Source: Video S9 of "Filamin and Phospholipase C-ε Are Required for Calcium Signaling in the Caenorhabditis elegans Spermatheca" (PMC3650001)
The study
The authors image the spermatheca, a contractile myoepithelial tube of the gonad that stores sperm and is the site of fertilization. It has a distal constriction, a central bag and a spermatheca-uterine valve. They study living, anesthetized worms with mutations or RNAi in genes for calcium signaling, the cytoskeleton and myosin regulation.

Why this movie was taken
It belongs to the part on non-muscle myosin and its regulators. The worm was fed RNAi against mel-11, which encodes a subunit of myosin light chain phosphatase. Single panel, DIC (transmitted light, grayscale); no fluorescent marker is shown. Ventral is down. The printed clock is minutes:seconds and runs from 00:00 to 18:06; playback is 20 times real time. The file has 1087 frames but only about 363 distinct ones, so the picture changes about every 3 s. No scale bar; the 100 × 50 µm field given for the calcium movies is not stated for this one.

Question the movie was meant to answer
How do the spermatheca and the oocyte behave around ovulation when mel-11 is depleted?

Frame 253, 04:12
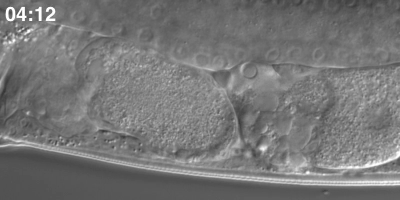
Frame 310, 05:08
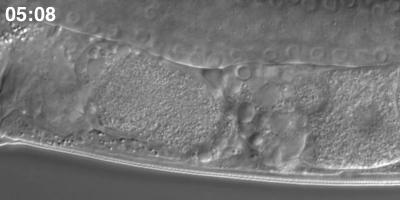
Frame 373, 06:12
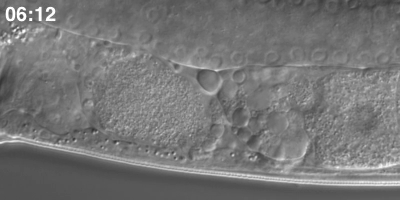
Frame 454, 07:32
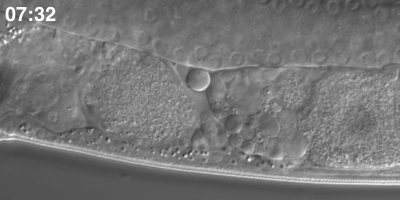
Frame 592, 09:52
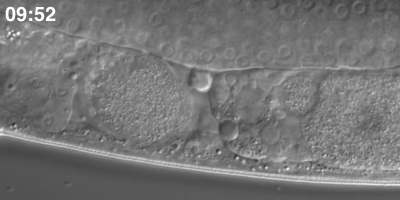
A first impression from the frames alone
Last granular portion moves back toward the gonad and persists as a smooth, round, apparently enucleate oocyte fragment. Frames: after most cytoplasm has reached the uterus, a granular patch in the distal bag slides distally at about 04:02-04:08 and dents the next oocyte. It becomes nearly circular and sharply bordered by 11:56, and keeps its shape through the focus change to the end. No nucleus is seen in either plane. Inference: a hypercontracted bag may empty at both ends, sever the oocyte and leave a sealed cytoplast under cortical tension. The timing suggests tearing during expulsion rather than pinching at entry. It would offer a natural test of membrane resealing and cortical tension without a nucleus.

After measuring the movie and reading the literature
Oocyte piece probably left behind during spermatheca entry
In one worm, as an egg squeezed into an over-contracted spermatheca, a round granular body that is probably a pinched-off piece of that egg appeared behind it in the gonad, a kind of breakage already filmed in other worm mutants.

What counts against the claim comes first. This is one body in one ovulation of one animal. No frame shows it continuous with the entering oocyte: granularity at its later position falls to 4.9 at frame 241 and then rises to 8.8 at frame 247, after a smooth-edged mass already sits in the left compartment. A texture-connectivity test did not discriminate, tracking fails at frame 245, and dense flow is noisy. Severing is therefore inferred.

The reader found a real object but misplaced it. The caption says oocyte entry begins at 1 minute, a hyper-constricted spermatheca resists it, and dorsal rupture starts at 15:30. The compartment filling on the left between about 02:36 and 04:08 is thus the spermatheca, and the emptying 'bag' is the proximal gonad arm. A tear during expulsion to the uterus is rejected; pinching at entry, which the reader disfavoured, fits better.

At frames 243-249 a tapered granular streak becomes a lump against the next oocyte, whose edge becomes concave. Texture rises first nearer the neck, then further away, within about 6 s. Sharpness elsewhere stays flat, so the field was not refocused, though local movement into the plane is possible. The body then persists to the end, on both sides of the jump at frames 741-743. From frame 621 it is about 44-50 px across; its edge gradient exceeds plain cytoplasm in 5 of 5 frames tested (2.2-2.9 against 1.1-1.8), but measured circularity does not discriminate. Its texture matches oocyte cytoplasm.

No nucleus is visible. After the focus change the detector does find the next oocyte's nucleus (1.2-1.3, against 6.5 in the body); before it, at frames 621-683, it misses that nucleus too. Because the nuclear envelope breaks down as ovulation begins, 'enucleate' would not follow anyway. Sealing, tension, the cutter and mel-11 as cause are untested.

I give severing at entry about 65%; a lobe or separate cell moving into the plane is the main rival, about 25%. No other movie opened can test it.

Figure 8A marks only an escaped embryo and spermathecal fragments, and the mel-11 passages found do not mention an oocyte piece. But the paper reports pinched-off oocyte portions in all itr-1(sa73ts) ovulations. Two-piece breakage at entry is filmed in pezo-1 and counted in formin mutants, where it goes with prolonged entry; hypercontractile spv-1 spermathecae sever oocytes. This is a probable mel-11 example of a known failure, not a new phenomenon.

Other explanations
1) Lobe of the next oocyte, or a separate small oocyte or cell, moving locally into the plane. For: granularity gap at frames 229-241, abrupt appearance, failed tracking. Against: dark border towards the next oocyte from frame 251, border kept in a second plane; streak comes from the neck side. About 25%.
2) Blebbed sheath or spermathecal cell. For: many vacuole-like bodies beside it. Against: those are clear, while this is as granular as oocyte cytoplasm; Fig. 8A's right-hand bodies are clear and unlabelled. About 6%.
3) First reader's version: egg already in the bag, torn during expulsion to the uterus. Against: caption timing and the identity of the left compartment, which later ruptures. Below 3%.
4) Splice or whole-field focus artefact. Against: sharpness elsewhere is flat across the appearance, and the body exists for nearly 500 s before the jump at 741-743. Below 2%.

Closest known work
Nearest: PMC7340503 (pezo-1; opened, passages read). Oocytes partly enter the spermatheca, are pinched by the distal valve and break in two, one piece staying in the oviduct (DIC, Fig 3F-I, Video 4). Same event; different gene.
PMC5148669 (exc-6/fhod-1; opened, passages read): breakage into two pieces during entry, tending to occur when entry is prolonged; fragments in the proximal gonad. Same event and end state; different genes.
PMC11518831 (opened, passages read): hypercontractile spv-1 spermathecae often sever oocytes on entry or exit (citing Bouffard 2019); mel-11 depletion explodes the spermatheca (citing Wirshing and Cram 2017). No mel-11 fragment in the passage read.
PMC6473838 (review; opened, passages read): cytoplasm pinched off when the valve closes on an unprotected embryo.
PMC3650001 (source; opened): pinched-off portion in itr-1(sa73ts).
Wissmann 1999, Bouffard 2019 and Wirshing and Cram 2017 were not opened; any of them may report it for mel-11.
LEFT AS NEW: only a probable mel-11(RNAi) example, n = 1, followed by rupture in the same ovulation.

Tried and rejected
Backward tracking failed (0.29 at frame 245) and dense flow was noisy, so no recoil is claimed. Texture connectivity did not discriminate. Circularity rejected: cytoplasm controls match it. A rounding-up curve rejected: outlines before frame 621 slip to neighbouring edges. S1 and S3 cannot show fragments. No micrometres given: no stated scale.

